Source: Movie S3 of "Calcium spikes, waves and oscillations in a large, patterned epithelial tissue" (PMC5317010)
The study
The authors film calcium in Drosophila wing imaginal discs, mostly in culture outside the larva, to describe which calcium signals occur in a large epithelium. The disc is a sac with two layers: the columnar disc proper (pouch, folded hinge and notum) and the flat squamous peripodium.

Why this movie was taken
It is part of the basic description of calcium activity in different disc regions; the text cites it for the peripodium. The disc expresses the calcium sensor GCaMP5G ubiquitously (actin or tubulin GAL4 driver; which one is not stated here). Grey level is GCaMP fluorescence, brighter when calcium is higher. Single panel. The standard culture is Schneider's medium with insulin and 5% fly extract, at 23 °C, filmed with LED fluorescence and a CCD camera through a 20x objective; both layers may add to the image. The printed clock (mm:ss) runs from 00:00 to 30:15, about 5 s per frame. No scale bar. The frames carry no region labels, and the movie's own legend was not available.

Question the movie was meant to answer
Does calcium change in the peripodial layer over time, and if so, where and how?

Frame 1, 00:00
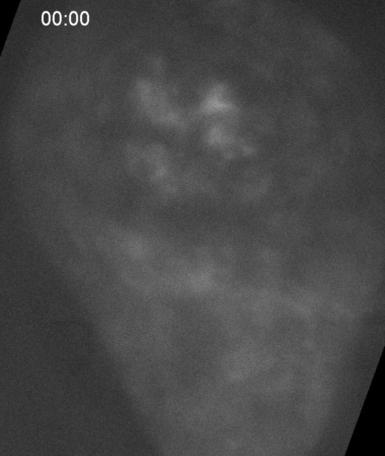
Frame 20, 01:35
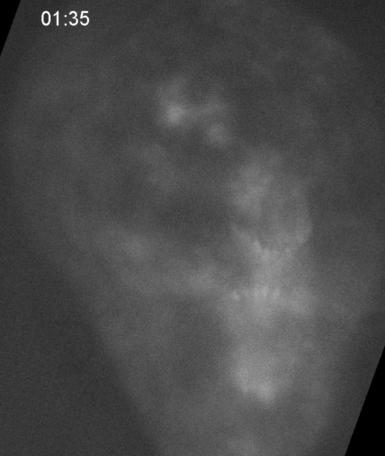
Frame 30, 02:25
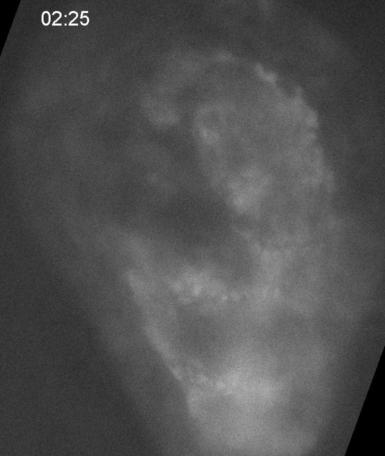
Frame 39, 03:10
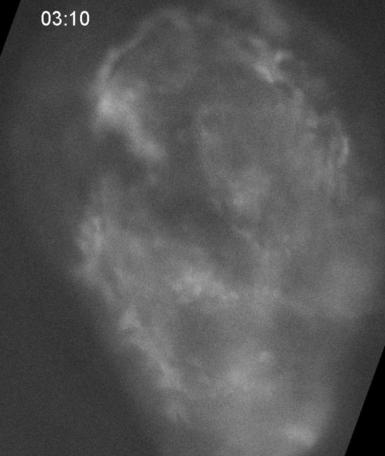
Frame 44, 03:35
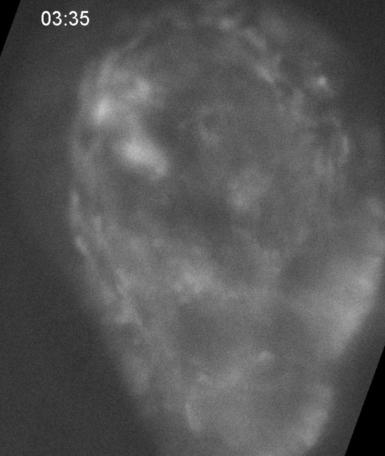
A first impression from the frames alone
The same cell clusters light up in every slow pouch wave, like a fixed excitable mosaic. Seen: a Y-shaped cluster and a compact spot beside it are raised in early frames (00:00-01:40), and again at 05:45-07:00, 12:55-15:30 and 23:20-24:10, apparently at the same places. A third spot farther toward the lateral side recurs at 03:35-05:10 and 13:25-14:55. When the fast sheet covers the pouch (16:15) these places do not stand out, so uneven sensor level or thickness explains little of the pattern. Inference: these cells have lasting differences in excitability, IP3 production, ER load or coupling. A lasting mosaic in a tissue of seemingly similar columnar cells could match clones, compartments or cell-cycle state. The position match was made by eye plus the correlation in the notes.

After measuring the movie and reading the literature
Fixed bright patches probably reflect uneven sensor levels
Two bright cell clusters in this fly wing disc do light up in all four slow calcium waves, but most of the brightest spots are already visible when calcium is quiet, and the authors state that such fixed patches come from uneven production of the fluorescent sensor.

What could not be tested comes first: no calcium-independent protein was filmed in this disc, so the cause of the bright patches is inferred, not shown.

The pouch carries slow calcium waves, and a fast calcium sheet crosses the overlying peripodium. The first reader saw the same clusters in each slow wave. The Y-shaped cluster and compact spot do stand out in 4 of 4 waves; the third spot is clear in two, as the reader roughly said. Wave maps agree in 6 of 6 pairs (r 0.74-0.85; controls at most 0.34). The mosaic is not spot-for-spot identical: only 3 of the 10 strongest spots recur within 5 pixels in all four waves, against 2% by chance.

The inference that these cells are lastingly more excitable does not follow. It relied on the spots fading when the sheet covers the pouch. The sheet is another cell layer, so it says little about sensor level below. In Movie S4 its pattern is unrelated to the pouch's (r 0.04-0.10); in this movie the comparison is mixed.

The quiet disc is more telling. Seven of the 10 strongest spots are peaks at rest here, 7 of 10 in S4 and 6 of 10 in S1. Resting fine structure matches the wave maps at 0.69-0.90. In S4 it explains 83-85% of the pattern in both waves. In 0 of 5 waves did bright spots fire significantly earlier or longer.

The source paper gives the explanation. Its supplement says stable GCaMP patches are due to variegated GAL4 and UAS expression, and its act>GFP control is mottled. The same kind of variegation is known in follicle cells (PMC5217119).

Several measurements go against a pure sensor explanation. Rest explains only 47-81% of the fine pattern in this movie. A shared residual remains in 6 of 6 pairs and in S4. Gain on the resting image varies between waves (2.8-4.7). Bright spots were later or briefer in 2 of 5 waves. Haze, peripodial light, overlap with the sheet and sensor nonlinearity could produce these, but that is untested. Thickness or focus would mimic expression.

I keep variegated expression as the main cause at about 80%, for the discs measured here (three discs, nine waves). The observation is real; the proposed excitability mosaic is unsupported, and a small real calcium component stays open.

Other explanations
1. Lasting differences in excitability, IP3, ER load or coupling as the main cause: about 6%. For: shared residual in 6 of 6 S3 pairs and the S4 pair; timing effects in 2 of 5 waves. Against: most strong spots are present at rest; in 0 of 5 waves do bright spots fire significantly earlier or longer. A minor contribution is not excluded.

2. Thickness, buckling or focus as a fixed optical gain: about 11% as main cause. For: widefield imaging; predicts the same match between rest and waves. Against: the authors' statement and mottled act>GFP control. Not separable from expression here.

3. Higher resting calcium in hot patches: about 2%. Would also brighten the rest image. Needs a calcium-independent reference.

4. Camera pattern, repeated frames or drift: about 1%. Minimum frame difference 2.77, drift at most 0.9 px, and the S4 sheet over the same pixels shows another pattern.

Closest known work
Nearest: PMC5317010 (source, opened): same movie and patches, explained as variegated sensor expression. Left as new: only the measurement that the pattern matches the quiet image and the small unexplained residual.
PMC5217119 (passages read): GAL4::UAS-GFP variegation in ovarian follicle cells; same mechanism, other tissue, no calcium. Lee and Spradling 2014, cited by the supplement, was not opened.
PMC4980486 (passages read): wing-disc waves whose propagation pattern is generally repeated per disc; not fixed bright patches.
PMC8601605 (passages read): initiator and standby cells differing in PLC activity in wing discs; closest to the excitability reading, but about who starts signals.
PMC4387530 (passages read): intrinsic variability of calcium transients in human urothelial monolayers; other system.

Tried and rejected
Misplaced first spot coordinates, replaced by maxima and 10% pixel sets. dF/F with an assumed offset: at 54 the match to rest is 0.01 and 0.05 in C and D but -0.36 in B, while waves agree at 0.48; it depends on an unknown offset, so not used as proof either way. Adding the peripodial pattern to the regression removes little more. S1 troughs hold residual waves and match S1 maps poorly (-0.53 to 0.09), so the 5th percentile was used. S3 sheet against slow waves is mixed (-0.08 to 0.48) and was not used as a clean control. Clone or compartment identity is not testable without markers.

